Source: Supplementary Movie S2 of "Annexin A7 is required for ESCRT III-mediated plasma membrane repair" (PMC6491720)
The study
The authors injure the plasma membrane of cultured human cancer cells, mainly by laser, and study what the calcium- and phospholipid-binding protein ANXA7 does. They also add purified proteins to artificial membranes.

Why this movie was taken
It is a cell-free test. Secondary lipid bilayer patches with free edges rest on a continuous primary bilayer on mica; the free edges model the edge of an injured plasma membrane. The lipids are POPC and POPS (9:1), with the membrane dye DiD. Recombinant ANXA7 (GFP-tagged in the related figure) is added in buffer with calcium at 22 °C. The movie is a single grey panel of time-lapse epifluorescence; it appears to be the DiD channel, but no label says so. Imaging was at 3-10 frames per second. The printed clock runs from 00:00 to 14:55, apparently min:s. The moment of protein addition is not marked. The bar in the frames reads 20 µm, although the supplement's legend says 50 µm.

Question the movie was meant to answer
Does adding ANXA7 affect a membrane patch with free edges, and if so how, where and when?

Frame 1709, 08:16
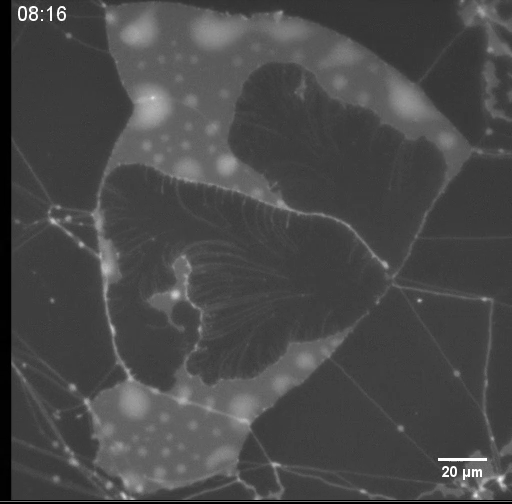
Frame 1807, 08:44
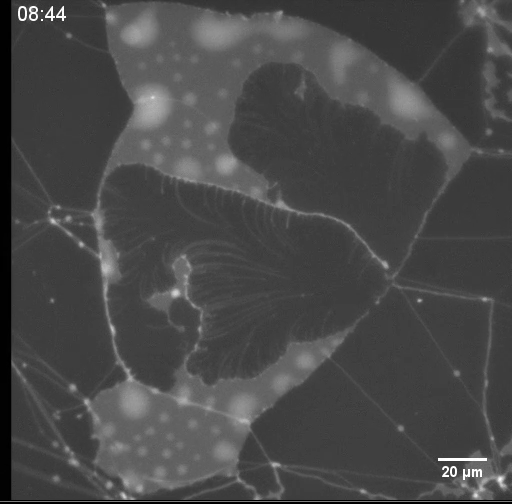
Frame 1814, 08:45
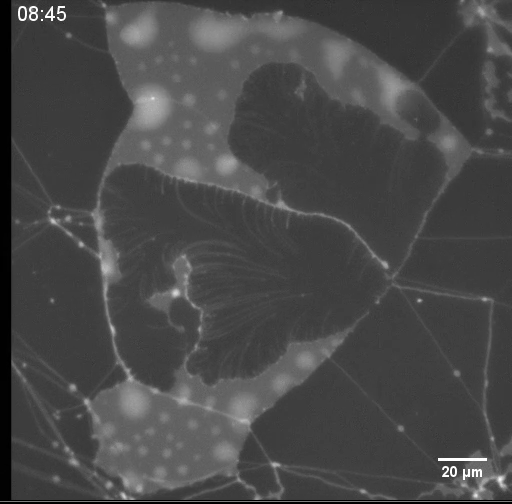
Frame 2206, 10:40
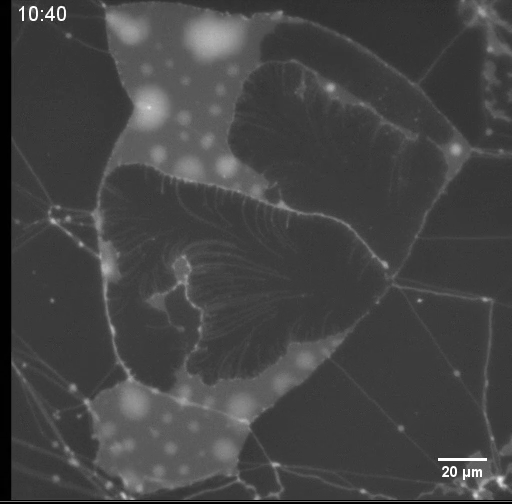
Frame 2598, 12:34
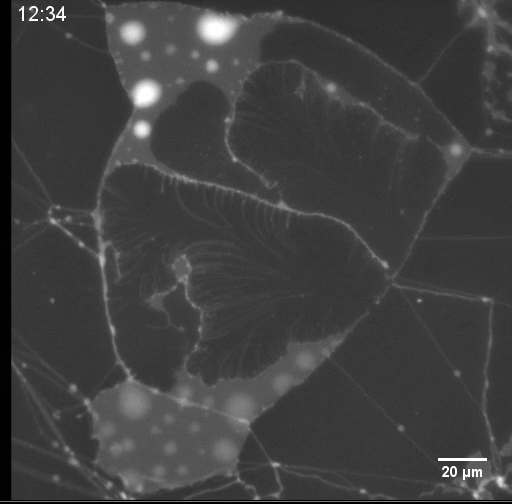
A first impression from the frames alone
Lenses compact and brighten after each later rupture, then broaden again before the next: a possible load-and-fail cycle. Seen: the corner lens is compact with a bright core at 06:49, broad and soft by 08:16-08:44, somewhat brighter again at 08:58 after the third rupture, and broad by 10:40-11:31. It becomes very compact and bright at 11:57 after the fourth. Neighbouring upper-patch lenses follow, while lower-patch lenses stay broad. After the fourth rupture the lenses stay compact for about three minutes and no fifth rupture occurs. Ruptures at about 03:05, 06:15, 08:45 and 11:45 are also spaced by roughly two and a half to three minutes. Inference: lens shape may report membrane tension, with tension rebuilding as lenses flatten and the sheet failing when a weak point gives way. The notes treat compaction only after the fourth rupture; repetition would make it a cycle. With so few events the near-regular spacing may be chance, and focus drift affects late frames.

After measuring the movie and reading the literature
Membrane lenses bead up when their sheet tears
In one annexin A7-treated membrane sheet, the bright lens-shaped inclusions brighten, and most narrow, within seconds of the sheet's two later tears, while lenses in a separate remnant do not; a sudden loss of membrane tension is the likeliest but unmeasured cause, lenses also gain some dye, and a repeating load-and-fail cycle is not supported.

Annexin A7 gathers parts of a flat lipid sheet into bright, fluid lenses. The first reader saw lenses tighten after each later tear and soften before the next, and proposed a load-and-fail cycle. Three limits come first: tension was never measured, the data are one patch, and the lenses do not keep a constant dye content.

The sheet loses area in four steps, starting at about 188, 376, 524 and 704 s. At the third and fourth tears, lens brightening is plain. Of small lenses that could be tracked, 16 of 16 and 9 of 9 in the torn upper sheet brightened, against 4 of 21 and 0 of 18 in the separate lower remnant; in other 20 s windows few did. All large lenses measured rose too, 4 of 4 and 3 of 3. Narrowing is less uniform: 14 of 17 and 10 of 14 small upper lenses, and the top-left large lens both times, but RMS width does not confirm it in the corner or top-centre lens. Focus and drift are steady at both tears.

Dye content rises as well: about 15-20% in the top-left lens and some 30% or more in small lenses. This withdraws a purely geometric reading. Growth alone should widen lenses, whereas most narrowed, so I favour a mixture: lenses round up and take in material from the retracting sheet.

A drop in tension would explain the rounding. Inclusions between leaflets are flat in a taut bilayer and round in a slack one, a rule stated for oil droplets, and this laboratory places ANXA7 lenses between leaflets. The remnant's indifference fits, as does the response about 300 px away within 3 s. It remains inference, about 60%.

The cycle is not supported. After the third tear three lenses tested lost 45-85% of their brightening, half within 17-33 s, but the fused top-centre lens did not. Before the fourth tear there is no shared trend, the starting level differs from the third, and after it nothing softens. Both tears open at or beside large lenses in the thin rim, so weak spots suffice. Three intervals show no rhythm. The second tear is mixed, although detected small lenses in one window rise from 8 to 46 while the remnant stays level.

The source paper shows this patch only at 0 and 4 min and its supplement adds nothing on lens shape. Boye 2018 is nearest: lens growth, lens rupture and one static contact angle. What is left as new is the joint response of intact lenses to a tear elsewhere in their sheet.

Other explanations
(1) Uptake: lipid from the retracting sheet is packed into lenses, making them brighter without tension setting their shape. For: dye content rises at both ruptures, and Boye 2018 says lens growth takes up membrane area. Against as sole cause: growth alone should widen lenses, yet 14 of 17 and 10 of 14 small ones narrowed. About 20% as the main cause; a real contributor.

(2) Merging. Real for top-centre at rupture 3, corner at rupture 2 and after about 770 s. Tracks that collided were dropped in a check, and all remaining lenses brightened. Unseen fusion with tiny lenses is not excluded. About 5% as general cause.

(3) In-plane squeezing by the moving sheet. Near lenses do deform, but after rupture 4 compaction outlasts retraction by over two minutes. About 8%.

(4) Focus, illumination, bleaching. Against: flat strand sharpness, unchanged remnant lenses, and a detectable true focus loss at 840 s. About 2%.

(5) More ANXA7 binding at new edges. Not testable without GFP over time; hard to reconcile with a 3 s onset about 300 px away. About 5%.

(6) Lenses are water blisters or folds rather than fluid between leaflets. Centre-peaked profiles argue against a simple dome. Bears on lens identity, not on the event; the tension account would survive in changed form.

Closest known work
Nearest: PMC6037701 (Boye 2018; passages opened), same group and system. Same: ANXA7/ANXA11 lenses, coalescence, lens growth with patch contraction, edge retraction causing lens rupture. It gives one static AFM contact angle (15.7 degrees). Left as new: intact lenses across a connected sheet change together when it tears, with a separated remnant unchanged.

PMC11169642 (review; passages opened): high bilayer tension gives lens-shaped, low tension round droplets, citing Chorlay and Thiam 2018 (not opened). Same rule; differs in oil droplets and no tearing.

PMC4197780 (passages opened): swell-burst vesicles whose membrane domains change in step with tension. Same: optical readout of repeated rupture; differs: closed, osmotically driven.

PMC11705222 (model; passages opened): droplet shape and surface tension in a bilayer.
PMC7226303 (review; passages opened): repeats rolling and lens formation.
PMC5102442 (abstract opening only): simulated ruptures in supported double bilayers.

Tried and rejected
Constant dye content during compaction: suggested by the threshold-based measure (changes of 2-12%), rejected after the fixed-aperture and radial-profile tests. RMS width in the corner and top-centre lenses: not discriminating. Pinned-edge position as tension probe: under 0.6 px. Gradual loading before rupture 4: slopes +4.0, +7.9, -3.2, -1.9, -2.3 %/min, no shared ramp. Before rupture 3 (460-522 s) slopes were also mixed for large lenses (-24 to +3.8 %/min), though small upper lenses faded (medians 0.93). First small-lens matching gave 8 matches at rupture 3 and only 1 at rupture 4, replaced by tracking. L1 half-maximum area unstable. Automatic scale-bar reading failed. Checks (part) and 34 stopped on script errors and were rerun in checks.

